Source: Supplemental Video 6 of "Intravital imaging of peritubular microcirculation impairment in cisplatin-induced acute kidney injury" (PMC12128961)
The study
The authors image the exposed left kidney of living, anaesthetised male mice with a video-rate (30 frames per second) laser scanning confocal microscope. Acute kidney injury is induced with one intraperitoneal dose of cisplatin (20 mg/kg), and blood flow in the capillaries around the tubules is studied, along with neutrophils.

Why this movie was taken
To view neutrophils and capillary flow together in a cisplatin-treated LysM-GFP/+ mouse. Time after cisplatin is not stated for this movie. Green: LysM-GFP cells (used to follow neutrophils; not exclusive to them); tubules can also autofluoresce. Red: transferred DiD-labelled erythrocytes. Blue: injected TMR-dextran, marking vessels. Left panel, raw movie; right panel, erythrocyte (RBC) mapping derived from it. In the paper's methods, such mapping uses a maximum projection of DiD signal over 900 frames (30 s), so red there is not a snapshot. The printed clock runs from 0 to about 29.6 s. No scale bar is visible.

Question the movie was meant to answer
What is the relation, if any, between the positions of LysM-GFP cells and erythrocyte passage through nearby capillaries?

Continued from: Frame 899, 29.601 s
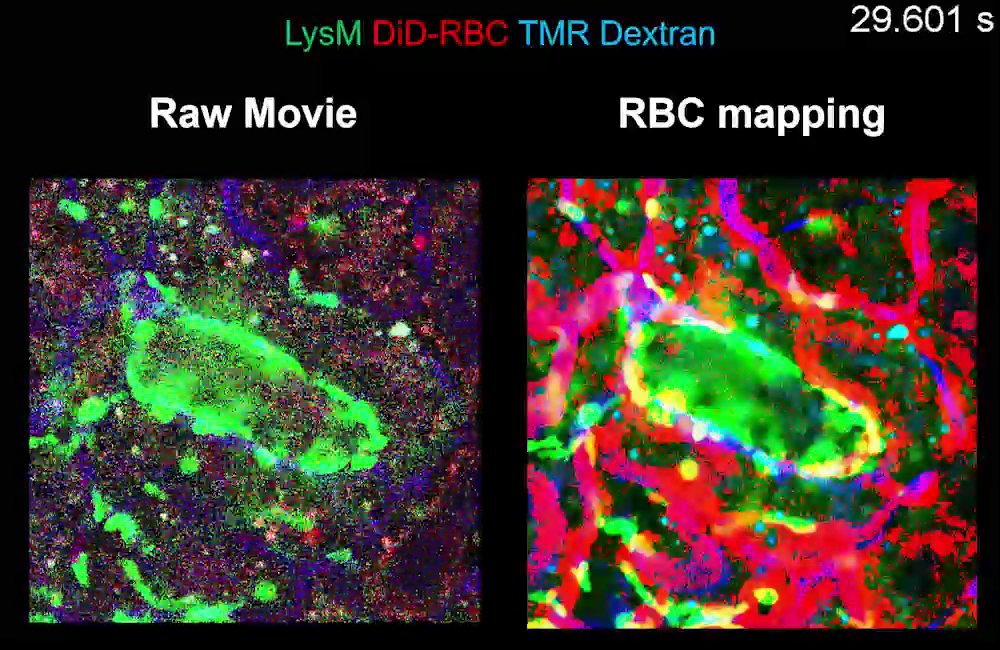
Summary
Peritubular capillaries supply the tubule epithelium and carry away what it reabsorbs, through lumens so narrow that an adherent leukocyte could slow or plug a branch. Here LysM-GFP cells form a cuff around what is probably a tubule, perhaps bent or two side by side. They barely move in 29.6 s, by less than a tenth of an erythrocyte width, so they are arrested or crawl very slowly. The cuff's abrupt switches between thin rim and broad patches (0.000 and 0.396 s) recur every 0.51 s, so breathing probably moves the kidney in depth.

Meanwhile, erythrocytes spread through the mesh. The map accumulates moving DiD signal in one-second steps, from about 4% of the field in the first second to 17% by 5.610 s and 44% at the end, still rising. Erythrocytes run along the near upper flank to the junction at the cuff's upper end (13.530-14.06 s, and again 23.661-24.45 s), pass an elongated LysM-GFP cell (14.949-15.213 s), slow beside a round one (about 20.4 s) and probably round the cuff's near end (29.337-29.469 s). The mid-upper flank stays nearly empty; the mid-lower flank fills late and partly.

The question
In this field, LysM-GFP cells do not broadly impede erythrocyte passage nearby. By the end, DiD has visited about 54% of the area within half an erythrocyte width of these cells, 52% at one to two widths and about 40% farther away. The nearby coverage is slightly above the chance range for shuffled positions (39-53%), and four of the cuff's eight sectors are more than three-quarters visited. On dextran-marked vessels the coverage next to the cells is only slightly lower (69% against 74% beyond one width). The transits along the near upper flank and past the elongated cell show directly that a LysM-GFP neighbour need not block passage. Small local delays remain possible, at the elongated cell's near tip and along the mid-flanks, but the movie does not show that the cells cause them. Erythrocytes may pass above or below the cells, depth shifts mix sections, unlabelled erythrocytes are invisible, and the map ignores speed and omits stuck cells. One field has no untreated or neutrophil-depleted comparison.

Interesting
1. LysM-GFP cells line the cuff almost continuously, while those elsewhere are scattered. In the study's companion movies such cells are rare in a vehicle-treated kidney and plentiful after cisplatin, which favours recruitment by injury, perhaps to an injured tubule segment; resident macrophages or autofluorescence may add signal. I am confident of the pattern, not the cause. Ly6G and macrophage labelling with an injury marker such as KIM-1 would test it.

2. Erythrocytes repeatedly pause at the same tip of the elongated cell, then sometimes cross. Labelled cells occupy the approach as often as the tip (23-30 and 27 of 287 held frames) but are seen in only 5-8 past the cell. They may speed up beyond it or leave by a second mapped channel toward the cuff's far upper flank, so a branch explains the pauses as well as a leaky valve would. My confidence is moderate for the pauses, low for the cause. Faster volumetric imaging with an endothelial label, before and after that cell leaves, would separate these.

3. In a companion movie, CD11b antibody gives a fuller erythrocyte map after cisplatin, although here erythrocytes pass beside LysM-GFP cells. Neutrophils may affect perfusion upstream or through mediators rather than by plugging the nearest capillary. My confidence is low, since each is one example field. Mapping flow upstream and around each cuff, before and after antibody in the same kidney, would test it.

